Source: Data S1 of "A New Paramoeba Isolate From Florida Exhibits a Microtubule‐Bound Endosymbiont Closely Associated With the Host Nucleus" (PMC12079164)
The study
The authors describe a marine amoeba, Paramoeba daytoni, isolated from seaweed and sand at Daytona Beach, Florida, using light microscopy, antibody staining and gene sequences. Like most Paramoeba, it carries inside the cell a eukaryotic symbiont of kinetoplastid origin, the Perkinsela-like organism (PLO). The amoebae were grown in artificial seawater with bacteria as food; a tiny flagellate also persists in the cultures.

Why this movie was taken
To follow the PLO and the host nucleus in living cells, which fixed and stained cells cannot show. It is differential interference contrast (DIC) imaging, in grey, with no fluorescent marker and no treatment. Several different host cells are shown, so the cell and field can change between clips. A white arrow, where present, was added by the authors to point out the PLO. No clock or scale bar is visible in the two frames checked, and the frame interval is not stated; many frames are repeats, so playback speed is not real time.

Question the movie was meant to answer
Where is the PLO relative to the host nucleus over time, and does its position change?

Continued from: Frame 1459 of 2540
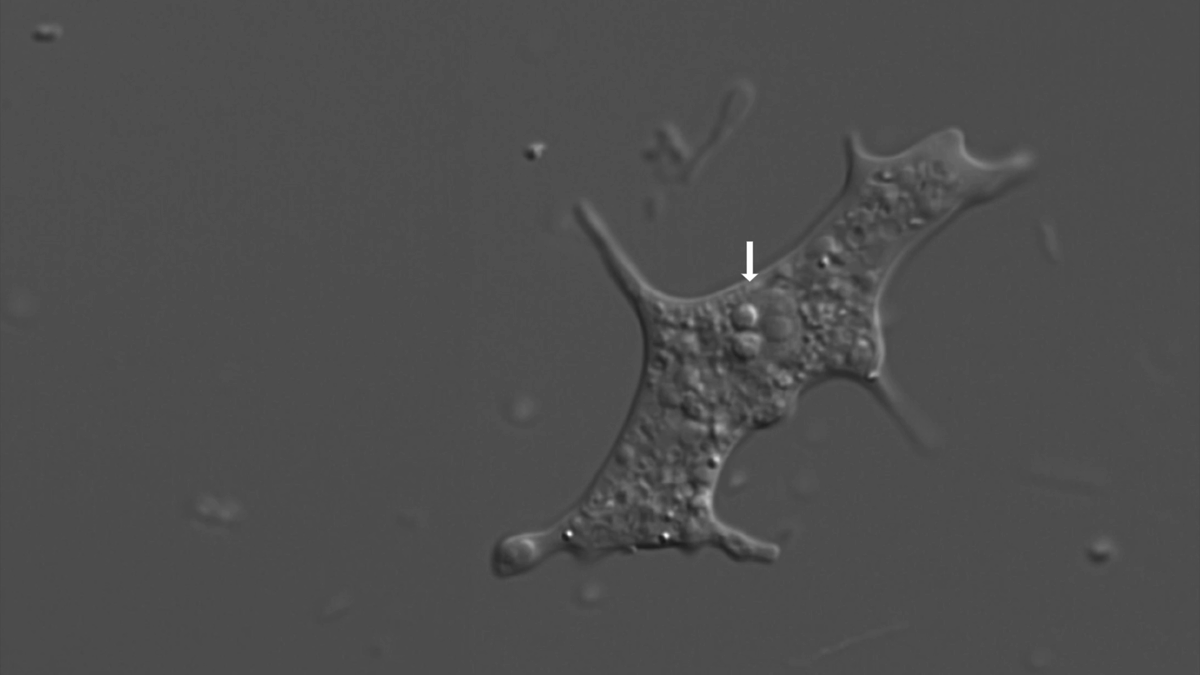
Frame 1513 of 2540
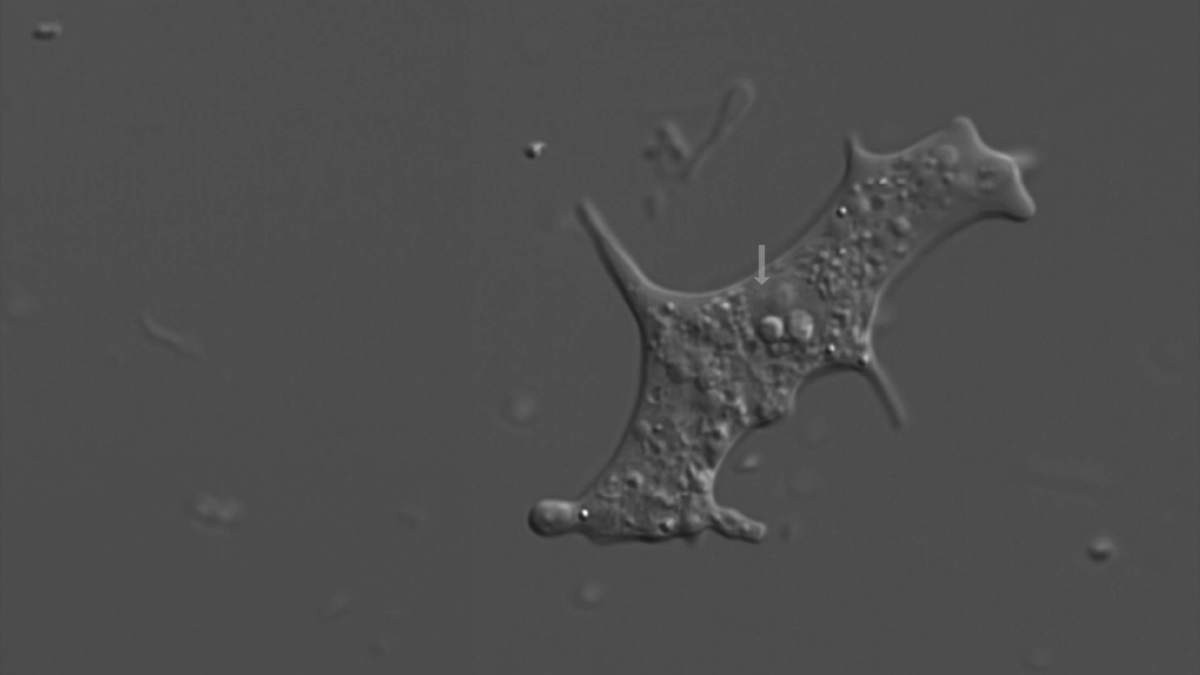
The amoeba is still drawing its rear in while the front broadens, and inside it the PLO pair and the probable nucleus make another quarter turn as a group. They hold nearly still at first, then turn quickly: the companion swings from behind the arrowed body to its front side, and the nucleolus swings the same way, so the pair goes from the rear face of the nucleus to its flank. The arrowed body moves least, while the nucleolus and companion shift more around it. Their mutual arrangement hardly changes, and the arrowed PLO stays a little over one diameter from the nucleolus. Shear from forward-streaming cytoplasm could turn them, but their turning together suggests that the PLOs and nucleus adhere or share a cytoskeletal surround. The nuclear edge carries no landmark, so the pair rolling along a still nucleus remains possible. The companion's banded interior again makes a second PLO more plausible than a plain vacuole, though not proven.

The front's raised projection gives way to a wide clear edge with a new blunt corner, while the rear knob pulls in. One side dactylopodium stays fixed, probably adhered; another shortens. The arrow fades as the clip nears its end.

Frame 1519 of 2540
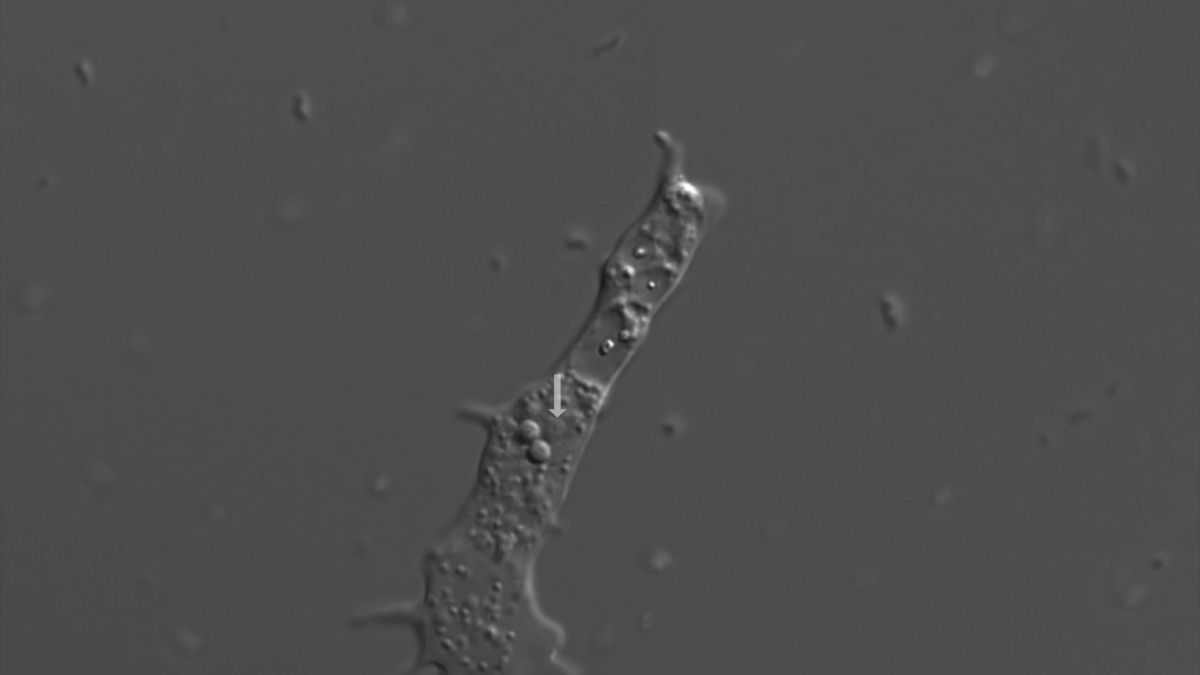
The movie now shows an amoeba in a new field, with different attached specks, so its changed shape is not locomotion; the previous clip ended with the oval's identity as the nucleus still unproven.

This amoeba is drawn out into a narrow strip and barely moves in these few frames. Its thin end holds large, clear compartments with refractile particles inside, probably food vacuoles with bacterial remains or waste. They nearly fill the cell's width, squeezing the cytoplasm into strands. A short, bent projection tips this end, while the broader granuloplasm leaving the field carries its own dactylopodia, so either pole could lead and no direction is shown yet.

Two smooth, round, similarly sized bodies touch just beyond the vacuoles. The newly appeared arrow points beside them, toward a paler, smooth patch, so I cannot tell which body is the PLO. They could be two PLOs, or one PLO and the host nucleolus, with the nucleus's outline too faint to see.

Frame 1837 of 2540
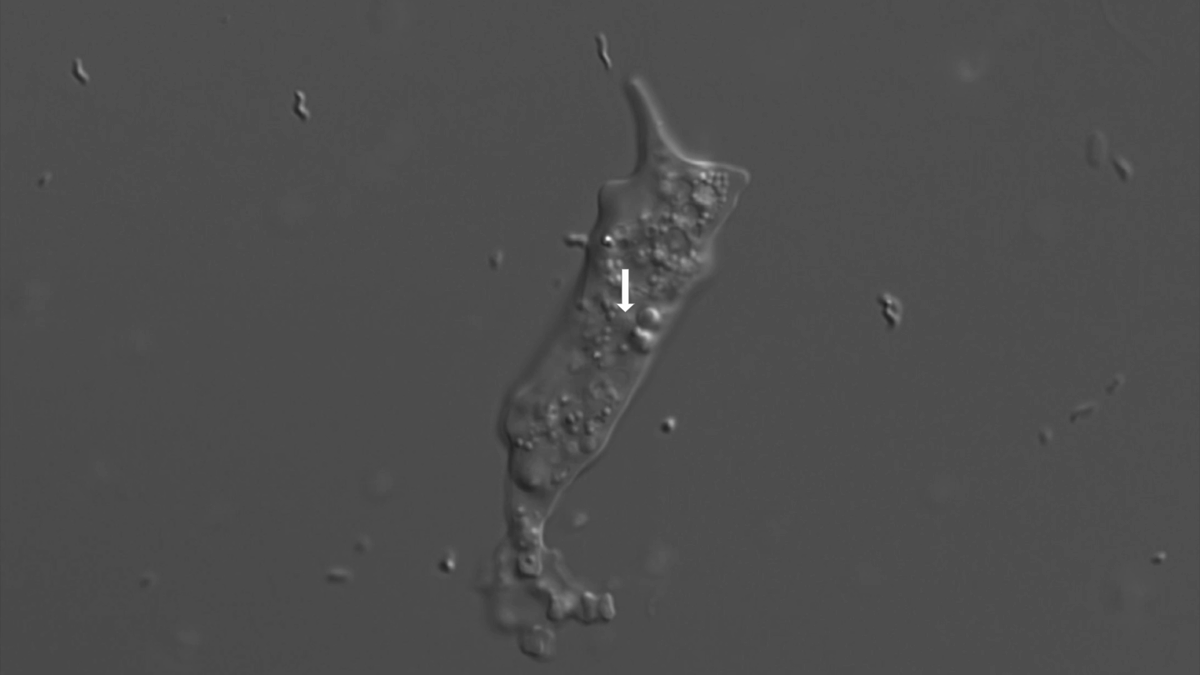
The amoeba commits to the vacuole-filled end as its front. Early on, this end stays nearly in place while the other end holds or extends side dactylopodia, probably a contest between two poles. Granuloplasm then streams toward the vacuoles, widening that end, and only late does it spread clear hyaloplasm and a new long dactylopodium. The opposite end narrows, and its fixed dactylopodia collapse into knobs and crumpled folds, as expected when actomyosin contraction pulls on weakening adhesions.

The largest vacuole rounds up as cytoplasm flows in, then is no longer distinct; expulsion, shrinkage or loss of focus could explain this.

The two round bodies barely move at first, then travel quickly with the stream, turning by more than a quarter turn about each other as they go. They are close in most views; shortly before the end only one is clear while the other blurs out of focus. The arrow tracks beside them, making it more likely that one or both are PLOs. A fine-grained, pale patch free of large granules lies against the pair's other flank early on, and a similar patch lies on the opposite flank by the end. If this is the nucleus, the pair again changed sides without leaving it, but its outline is too faint to be sure.

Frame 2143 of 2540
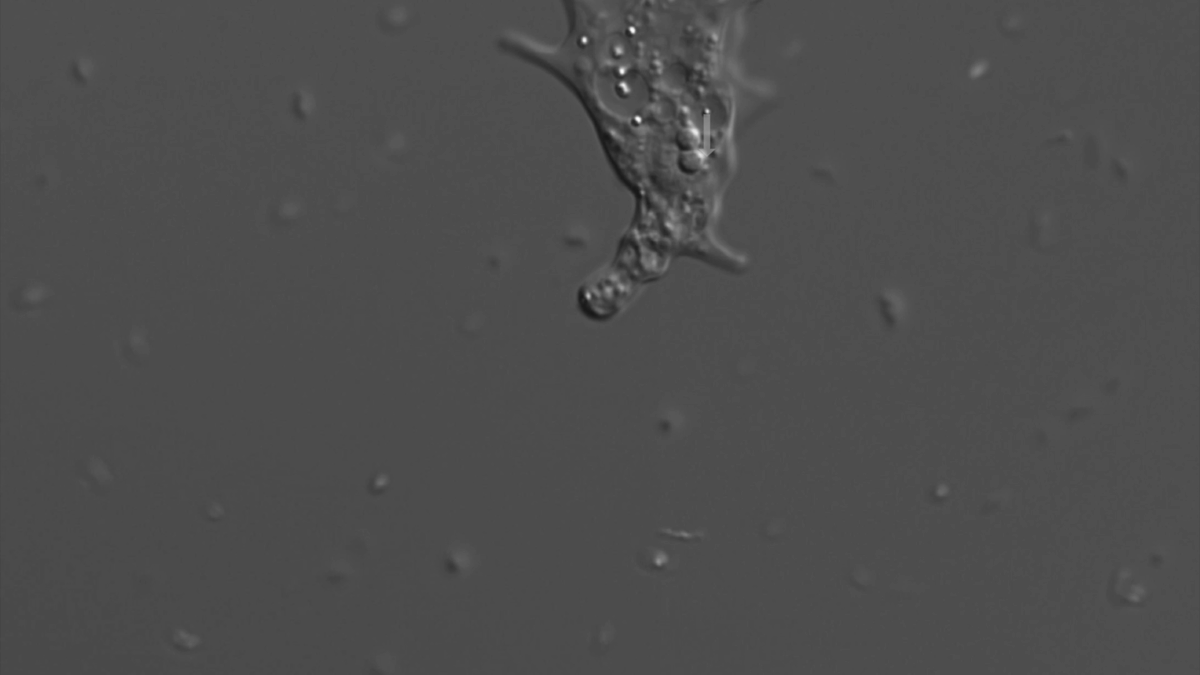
The amoeba keeps crawling the same way, and the main work now is clearing its rear. The front adds dactylopodia and leaves the field, while the crumpled tail compacts into a vacuole-filled knob on a thin neck and is hauled in about twice as far as the PLO pair travels, probably by actomyosin contraction. One flank dactylopodium keeps its tip almost fixed as the body passes, ending beside the rear, as an adhered anchor would.

A large vacuole holding refractile particles is distinct again in the forward granuloplasm. If it is the earlier one, its apparent loss was probably defocus, not expulsion.

The two arrowed bodies move slowly at first, then faster, and stay side by side with only a modest turn. Keeping together as the cell around them reshapes favours a linked pair, perhaps two PLOs. A smooth, pale patch beside them in several views could be the nucleus, but without a clear outline its closeness remains unproven.

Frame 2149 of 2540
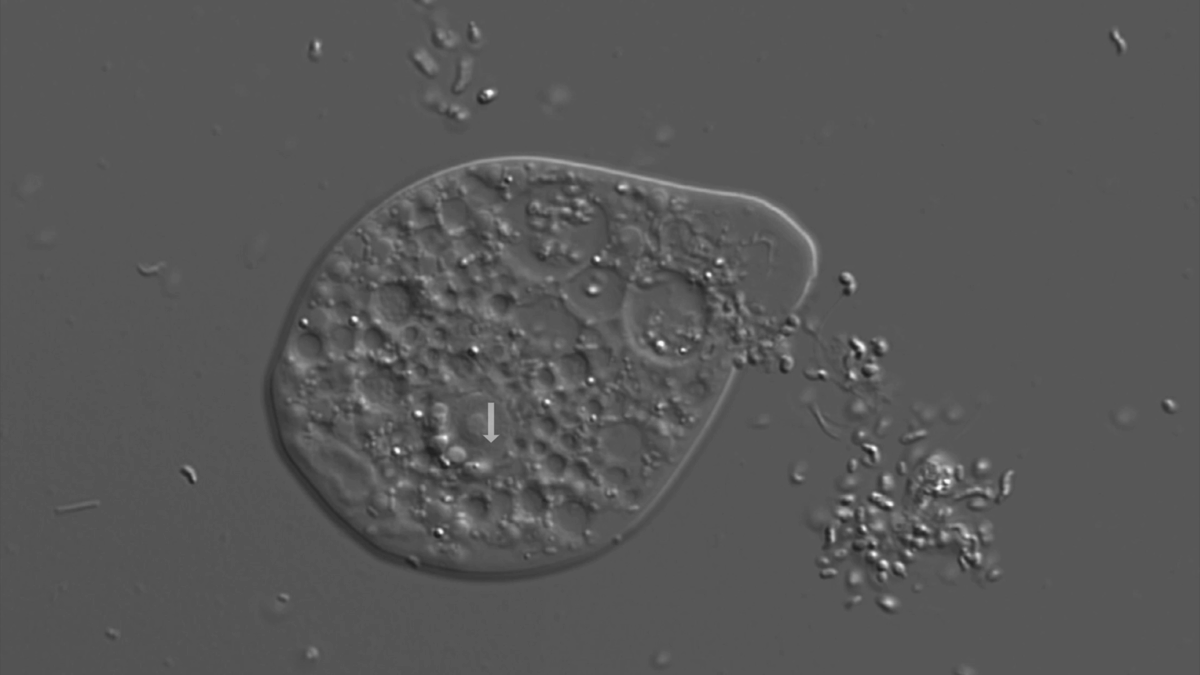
The movie now shows a different amoeba in a new field, and this one looks well fed and is not in the crawling form of earlier clips. It is broad and smooth-edged, with no dactylopodia, just one clear, probably actin-driven lobe beside a bacterial clump. Its granuloplasm is packed with vacuoles, the largest holding bacteria-like particles, so digestion is probably under way. Bacteria also crowd the notch beneath the lobe, where uptake is likely but not seen. Flattening under the coverslip could contribute to the spread shape.

This clip gives the clearest host nucleus so far, a pale round body with a smooth central nucleolus. Several small rounded bodies curve around one side of it, and the arrow that appears points near this arc. They are probably multiple PLOs, or PLOs that recently divided, though some could be vacuoles. The first view and those that follow belong to different moments: cell and attached bacteria jump together and the focal depth differs, so the fading of the nucleolus and the altered vacuoles are neither movement nor a response. The arc lies beside the nucleus at both moments. This supports perinuclear placement, but not yet its persistence.

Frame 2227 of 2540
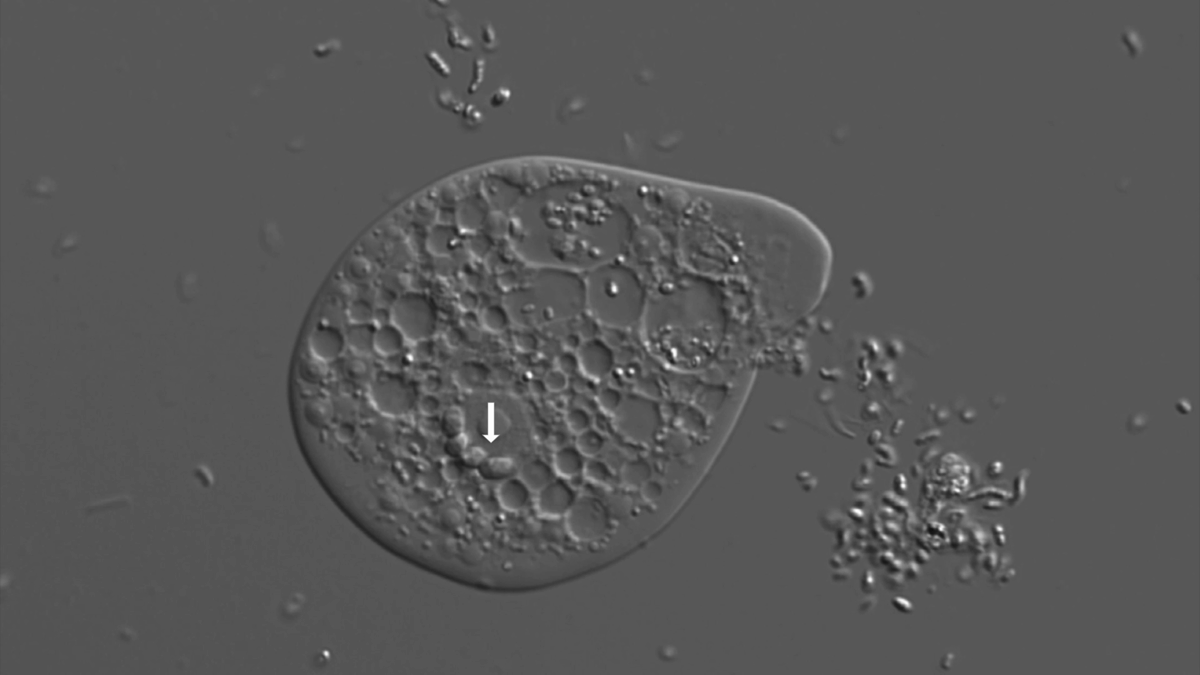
The amoeba stays almost in place. Its lobe and margin shift little more than the attached bacteria, so most of the apparent motion is field drift, and the bacteria in the notch are not visibly taken up. The lobe is therefore probably held in a balance of cortical tension and actin support rather than driving locomotion. Changing focus brings more vacuole outlines into view, so their sharper, more crowded look need not mean new ones formed.

That focus resolves the arc beside the arrow into about four oval bodies with faint inner contours, lined up around one side of the pale nucleus and its smooth nucleolus. Their structure and grouping make multiple PLOs more likely than vacuoles, though recent division is only a guess. The chain keeps its order, curvature and place against the nucleus while small granules around it rearrange. This supports a perinuclear attachment or a shared cytoskeletal pocket, but without strong cytoplasmic flow the link is hardly tested.

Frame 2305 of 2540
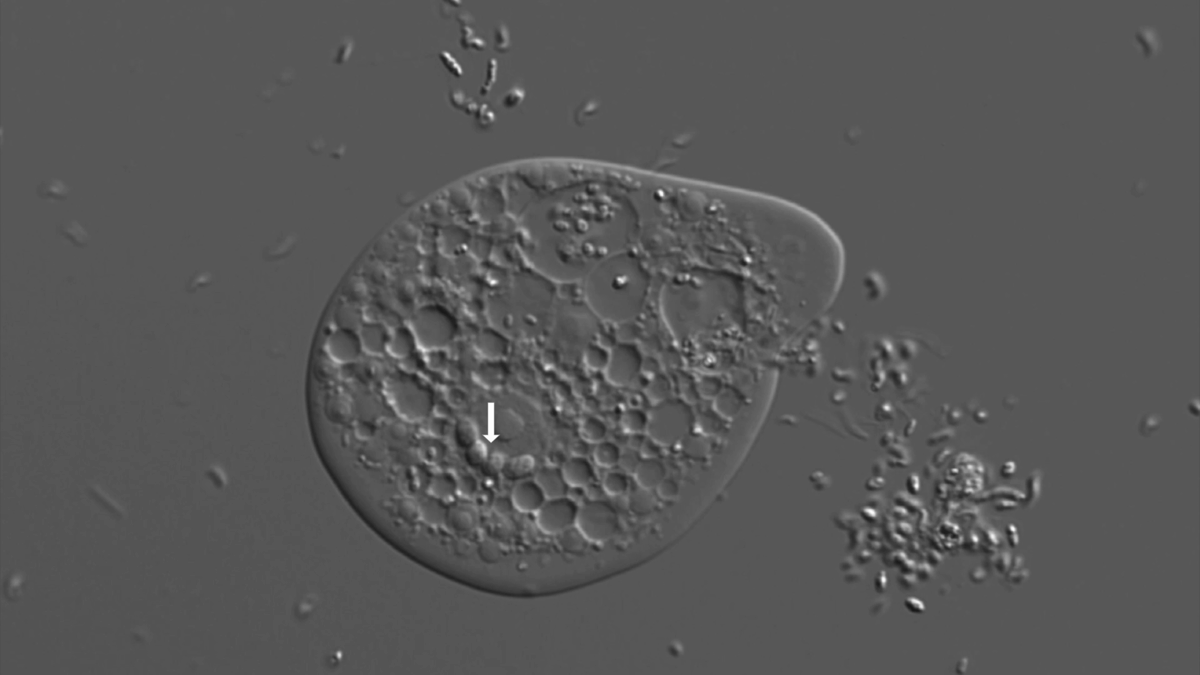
The amoeba remains stationary and keeps its PLOs gathered at the nucleus while its interior stays busy. The cell and the attached bacteria shift together, so that is mainly field drift; the margin opposite the lobe draws in only slightly, and the bacteria in the notch are still not visibly engulfed. Particles inside the largest vacuole rearrange without leaving it, as expected in a fluid-filled food vacuole, and small granules change neighbours, probably through Brownian motion and weak transport.

The nucleus and its nucleolus blur and then return with focus, and the row of about four probable PLOs is still curved along the same side. They keep their order, but the row seems to slide gradually along the nuclear edge by about half a PLO's width or less. Drift does not explain this, though focus might contribute. If real, it suggests PLOs linked to one another and held near the nucleus, yet not fixed to one spot on its envelope. No PLO visibly divides or leaves.

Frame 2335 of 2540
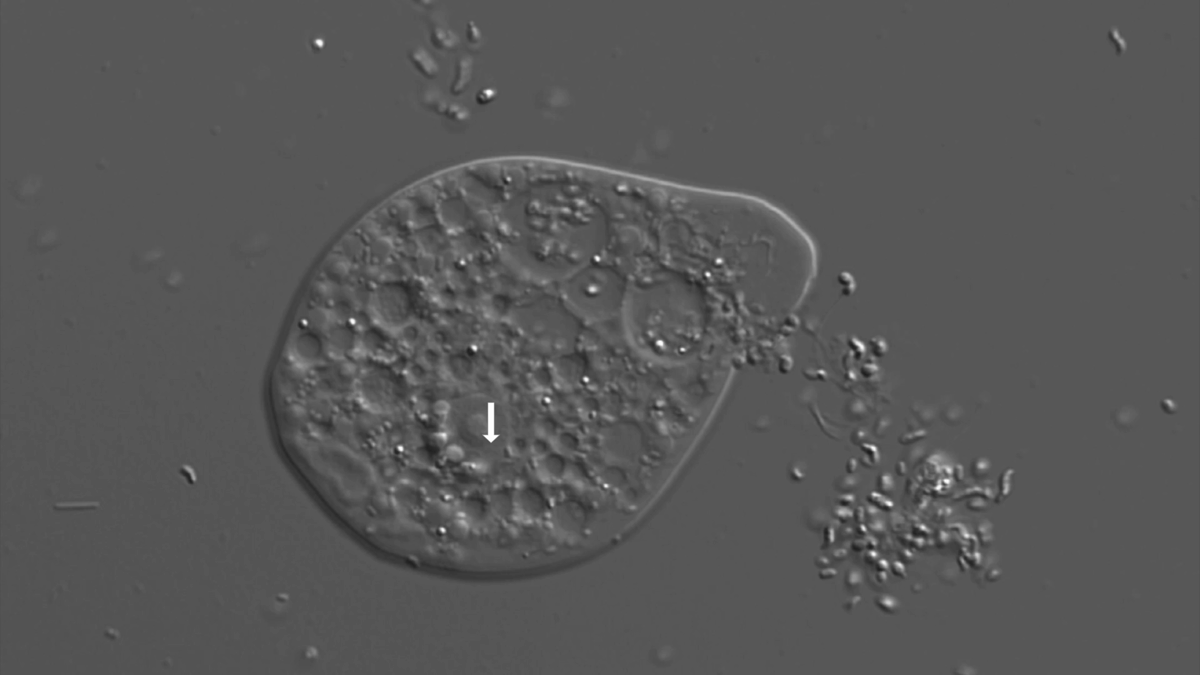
The amoeba first holds its place and keeps its PLOs at the nucleus while the row, which had crept along the nuclear edge, swings back by about the same small angle, roughly 12 degrees around the nucleolus. This looks like a slight rocking of a flexible row rather than steady travel, though focus may add to it. The sequence then jumps back to views from the start of this clip: the cell, the attached bacteria, the main vacuoles and the focal depth all return to their earlier state. The displacement of cell and bacteria together is therefore not crawling, and the pale, elongated compartments now visible near the margin opposite the lobe, like the rearranged particles in the largest vacuole, are not new.

The arrow stays in its fixed place while the cell is set back, so its tip now falls between the nucleolus and the end of the row. Several bodies line the same side of the pale nucleus, but this is the same recording again, so it adds no evidence that closeness lasts over a further stretch of time, and no change in PLO number can be judged from it.

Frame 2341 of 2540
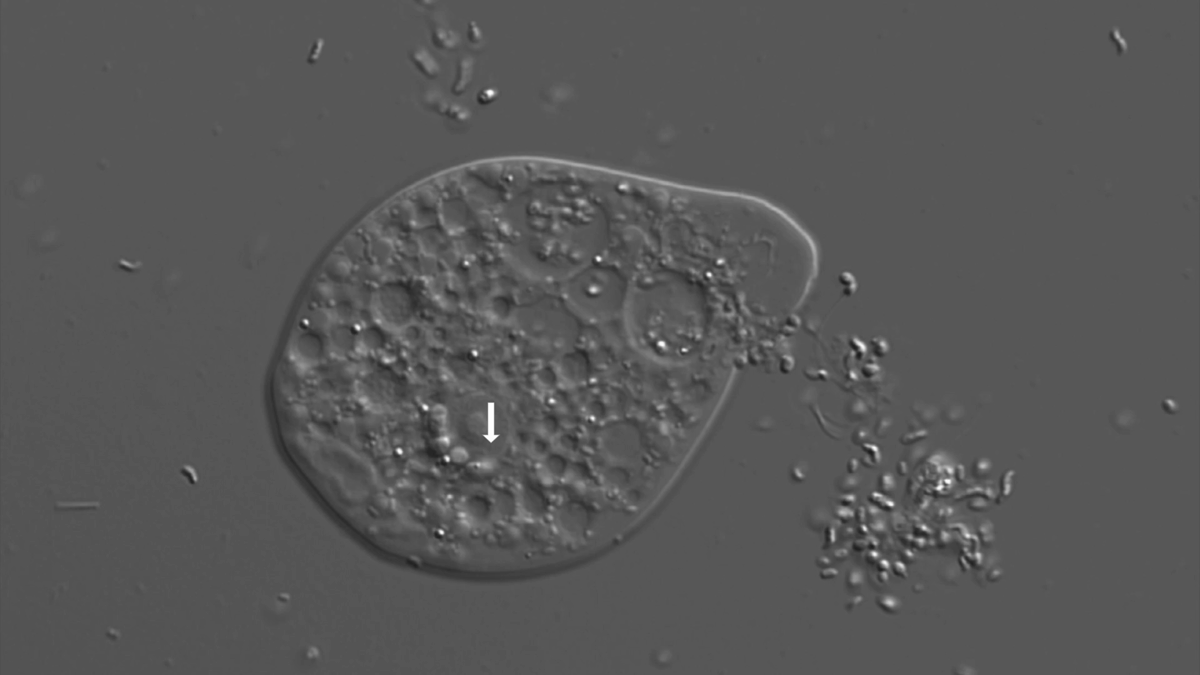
The amoeba stays put and keeps its PLOs at the nucleus while only its smaller contents move, in a repeat of the opening views of this clip. Its outline, lobe and main food vacuoles hold their places, the bacteria in the notch are still not visibly engulfed, and outside, a free bacterium turns from end-on to side-on. Near the nucleus, small refractile granules change neighbours and several small vacuoles shift or sharpen slightly, probably from Brownian jostling, weak cytoplasmic movement and a little focus change.

The row keeps its order and its curve around the same side of the pale nucleus, with its faint nucleolus. At least four bodies can be made out, as in the first showing. Staying put while loose granules move beside them suggests the PLOs are held by the nucleus or by one another, but over so short a view, size and crowding alone could also slow them. Because these frames repeat the earlier ones, they are not a second observation.

